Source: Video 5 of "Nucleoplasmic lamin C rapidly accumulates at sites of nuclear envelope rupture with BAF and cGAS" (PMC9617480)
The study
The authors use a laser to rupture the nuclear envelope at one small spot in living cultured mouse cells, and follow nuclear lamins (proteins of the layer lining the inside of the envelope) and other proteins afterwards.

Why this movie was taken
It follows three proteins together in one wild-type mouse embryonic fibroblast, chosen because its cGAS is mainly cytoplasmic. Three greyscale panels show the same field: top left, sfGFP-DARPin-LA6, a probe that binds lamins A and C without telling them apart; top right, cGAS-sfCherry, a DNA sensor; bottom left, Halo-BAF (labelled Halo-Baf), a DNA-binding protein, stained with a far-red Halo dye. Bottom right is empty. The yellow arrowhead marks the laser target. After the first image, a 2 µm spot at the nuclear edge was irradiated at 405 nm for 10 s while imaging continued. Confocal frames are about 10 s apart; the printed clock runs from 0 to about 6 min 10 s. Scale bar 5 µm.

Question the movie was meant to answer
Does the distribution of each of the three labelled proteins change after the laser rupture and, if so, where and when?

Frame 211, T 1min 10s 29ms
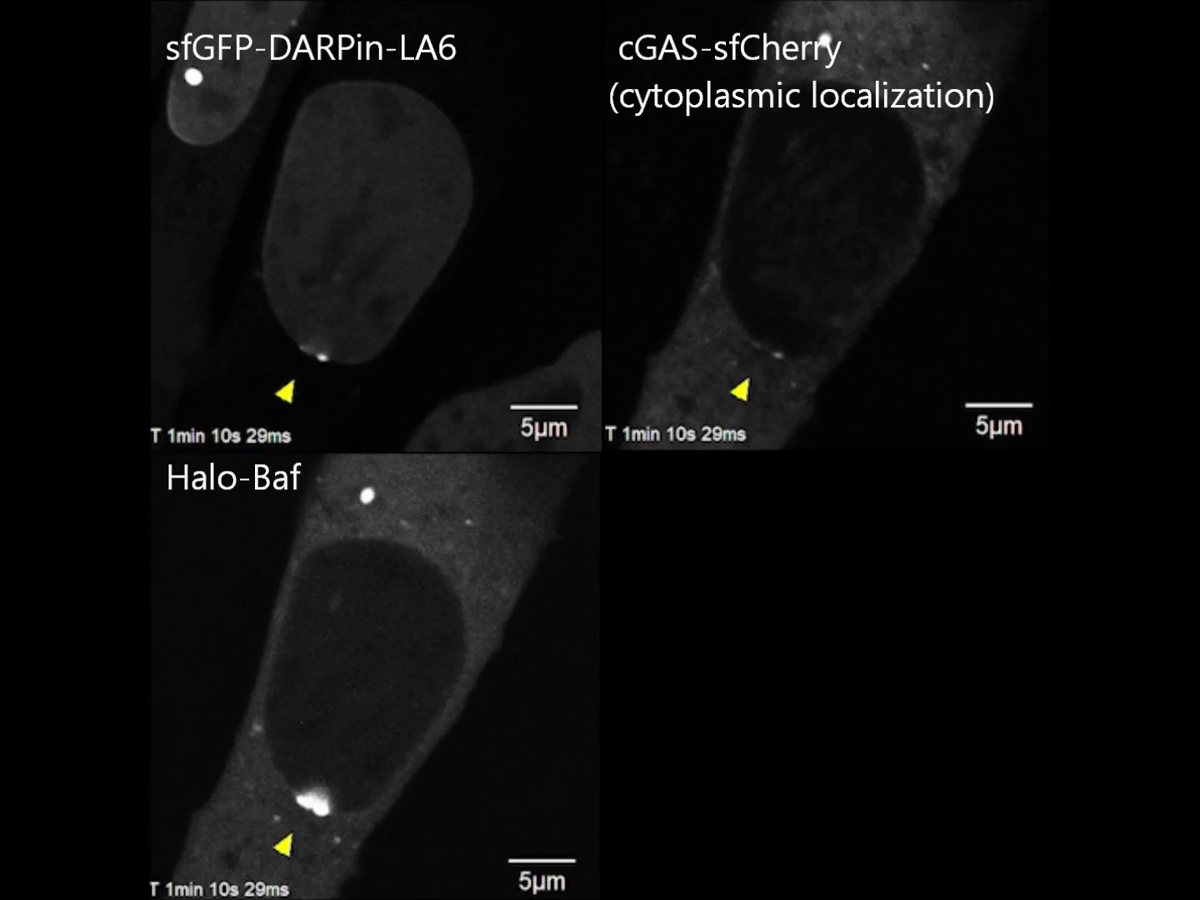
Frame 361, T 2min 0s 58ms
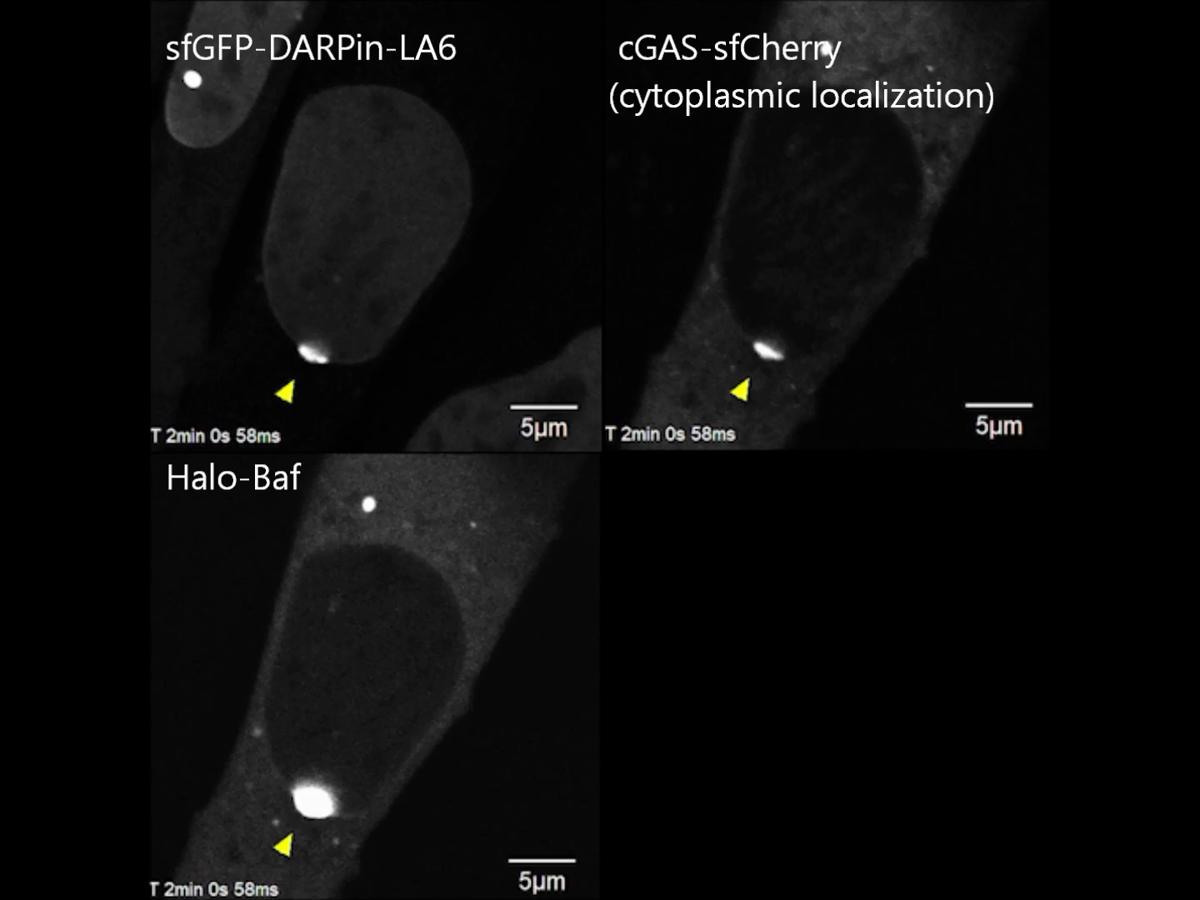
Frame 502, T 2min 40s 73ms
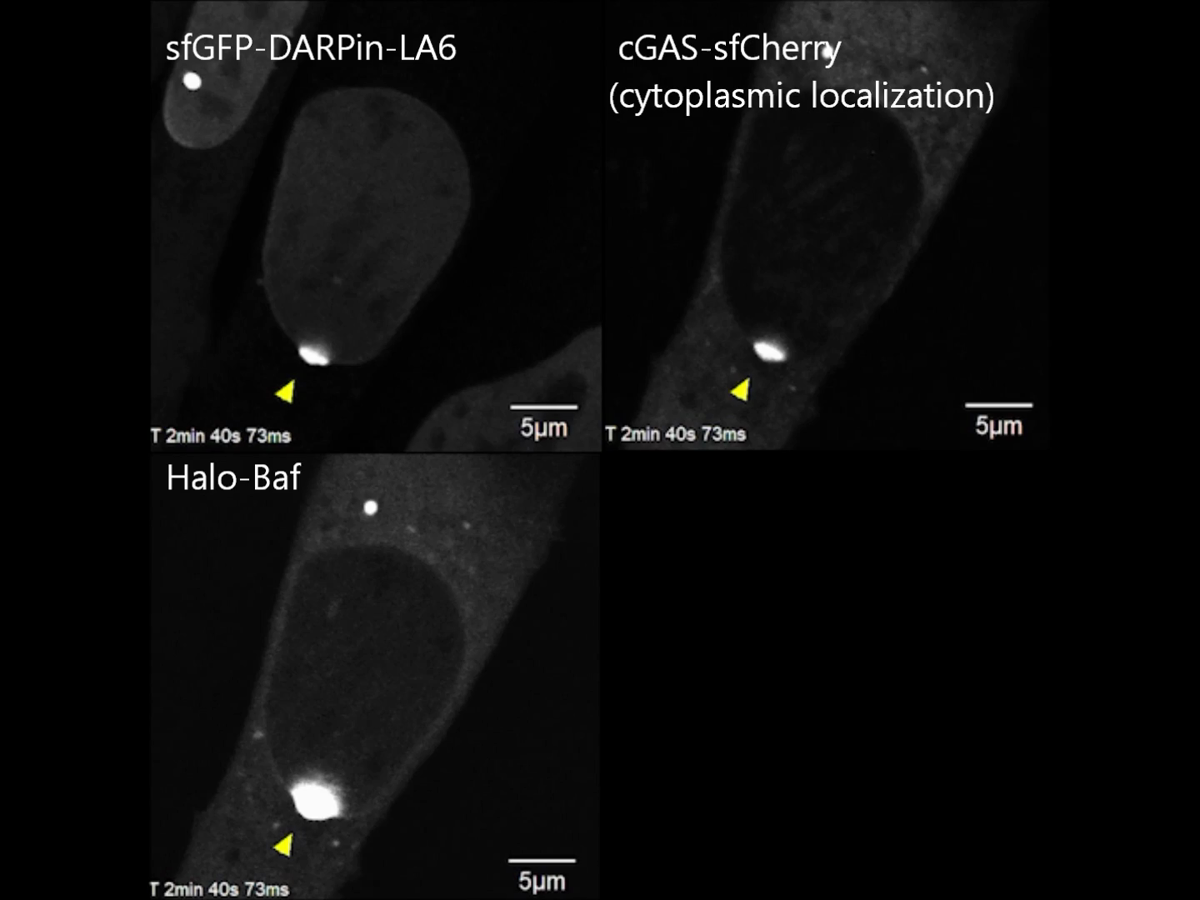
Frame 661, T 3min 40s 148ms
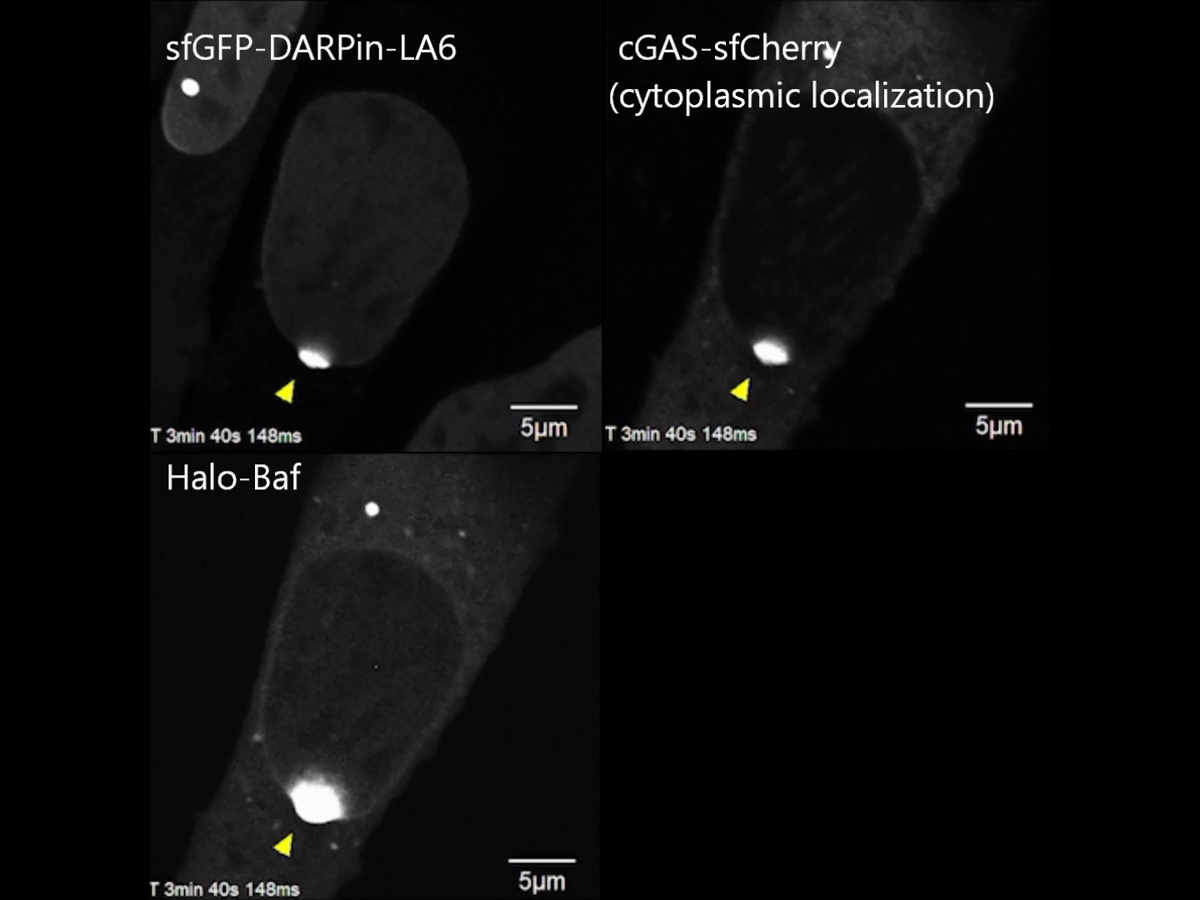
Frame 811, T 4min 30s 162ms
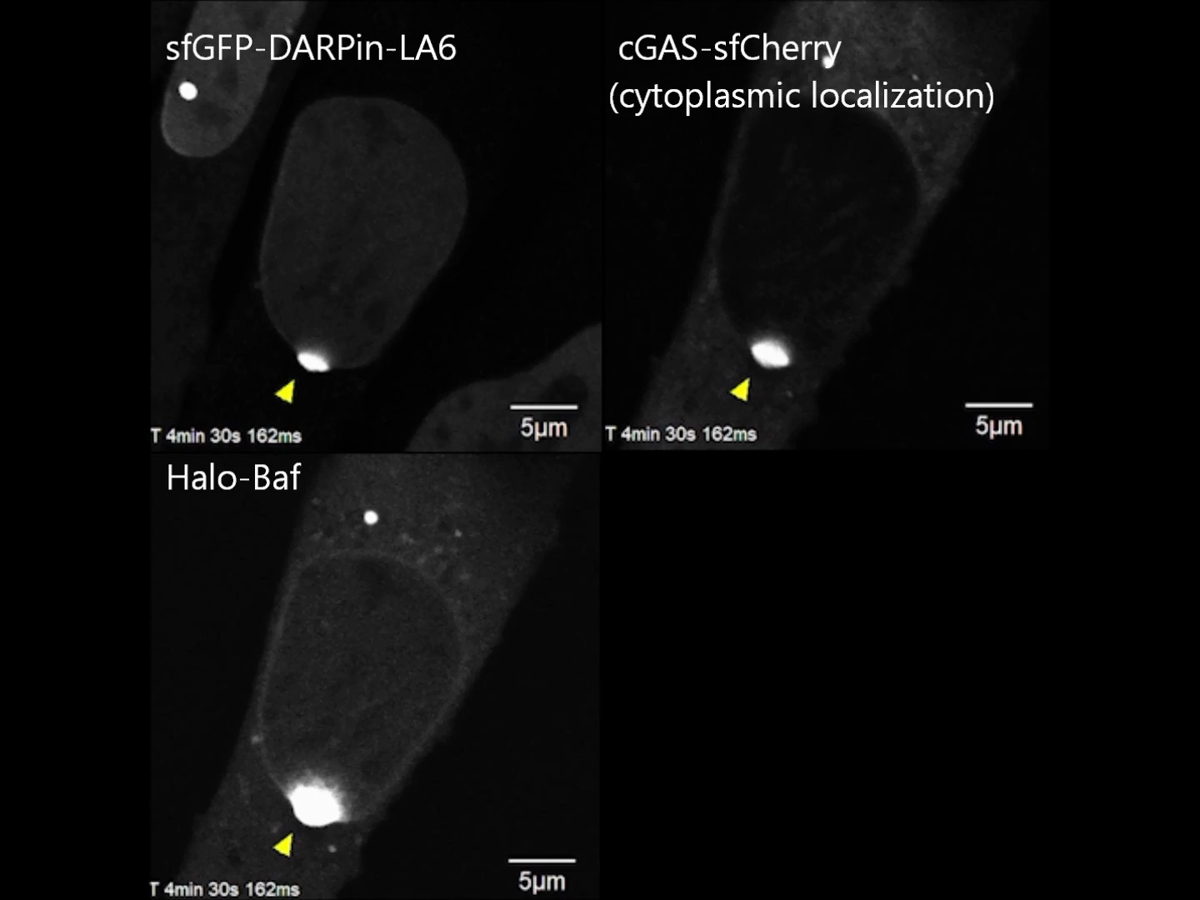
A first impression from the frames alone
The plaque seems to become layered: lamins A/C stay as a thin outer cap while cGAS and BAF extend inward. At 1 min 10 s the three signals lie at almost the same distance from the arrowhead. By the end the lamin probe is a flat cap at the nuclear edge, while the centres of the cGAS and BAF masses lie by eye roughly half a micrometre or more nearer the nuclear interior. This is the reverse of what their origins suggest: the lamin pool is nucleoplasmic and cGAS is cytoplasmic, yet cGAS reaches deeper. Lamins may be held where BAF meets new membrane or old lamina edge, while BAF and cGAS follow DNA into chromatin. The different plateaus could then reflect geometry: a surface fills, whereas a volume keeps filling. Saturation and channel offset could contribute, but a fixed offset should have been present at 1 min 10 s.

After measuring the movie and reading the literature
CGAS fills inward beneath a lamin cap
In one filmed cell, the lamin probe and the DNA sensor cGAS first light up in the same place after a laser breaks the nuclear envelope, but over the next few minutes cGAS spreads deeper into the nucleus than lamin does, an arrangement the authors already reported in fixed cells.

The decisive tests cannot be run: the files hold no unsaturated raw data, no DNA or membrane marker, and only one movie in which cGAS accumulates. What follows rests on 1 of 1 cell.

When the nuclear envelope breaks, proteins collect at the gap from both sides. The first reader noticed that the lamin probe ends as an outer cap, while cGAS and BAF seem to reach deeper, although cGAS came from outside.

For lamin versus cGAS this is seen. The panels align to within 0.1 µm along the inward axis in every frame, with no drift. At 1 min 30 s to 1 min 40 s the two signals share shape and place. Their bright cores are 0.11 µm apart at 1 min 50 s and 0.20 at 2 min 10 s. By the end the centres differ by 0.61 µm at a fixed threshold. Clipping and gain inflate that: matching the areas of the two signals and correcting registration leaves 0.26-0.51 µm, depending on the area chosen. The growth survives at every area. In coordinates moving with the nucleus, the inner edge of cGAS advances 1.41 µm after 2 min 10 s and that of lamin 0.38 µm.

For BAF the observation does not hold as written. Its panel clips early and it already looks about 1 µm deeper than lamin at 1 min 20 s, so its true depth cannot be read. In Video 6, where cGAS does not accumulate, BAF and lamin coincide within 0.04 µm throughout: 0 of 1 for layering of BAF under lamin.

The source paper already has the main result. It states that cGAS is often inside the protruded DNA while lamins A/C and BAF lie at its periphery, shows an image and profile (Fig. 7F-G), draws it in Fig. 10, and suggests that BAF is held by inner-membrane proteins. Lamin accumulation does need BAF (Fig. 5F-G). The finder's idea that lamin is held at the membrane matches the authors'; its pairing of BAF with cGAS contradicts them. Binding to chromatin, retention at the membrane, and plateaus set by surface or volume are all untested in this movie.

The nearest other paper I opened, PMC8909658, shows lamins recruited through BAF to laser ruptures marked by cGAS, without depth in the passages read. What remains new is timing: in one cell lamin and cGAS start together and separate from just under two minutes. That is a modest extension of a published finding, so I score it low.

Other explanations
1. Fixed channel or panel offset: rejected for cGAS vs lamin. Axis residual is within 0.1 µm in every frame and has no trend. About 2%.
2. Saturation or display gain only: accounts for part of the raw 0.61 µm and possibly all of BAF's apparent depth; area-matched separation still grows to 0.26-0.51 µm. About 7% as the whole cGAS effect.
3. Drift, rotation or focus change through a tilted plaque: nucleus moves about 1.75 µm along the axis. Channels share the section, so it cannot separate identical distributions, but could change the visible overlap of different 3D shapes. About 10% as a contributor; no z-stack to test.
4. Plateaus reflect surface vs volume filling: untested (clipped intensities); limited supply of mobile lamin is an equal alternative.
5. BAF and cGAS co-extend into chromatin: about 15%. Endogenous BAF staining and V6 (but without cGAS accumulation) oppose it; overexposed Halo-BAF shows an inner halo that leaves room.

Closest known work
PMC9617480 (source, opened): same proteins, same lamin-cGAS layering, same BAF/inner-membrane explanation; differs in being fixed, in protrusions, and in placing BAF with lamin. Left as new: only the live timing, from one cell. PMC8909658 (opened, cGAS passages): laser rupture with cGAS-mCherry and GFP-lamins, mobile lamin recruited through BAF; passages read measure lamin intensity and cGAS diameter, not depth. PMC9458464 (opened, keyword passages): abstract reports defective lamin A/C accumulation with BAF A12T; no cGAS layering in passages returned. PMC6605789 (tried, not in the open collection, unread).

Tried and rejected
Gradient cross-correlation between lamin and the other panels ran to its search limits and was discarded. Shared puncta gave only a rough layout check. BAF area matching failed through clipping. V3, wanted as a non-laser test, shows mEmerald-LC, NLS-sfCherry and bright field as decoded, so no cGAS; V2 has no cGAS. My first figure of 0.55 µm area-matched is replaced by 0.26-0.51 µm after registration correction at several areas, and my first onset of 'after two minutes' by about 1 min 50 s. Literature searches found nothing closer than the source.

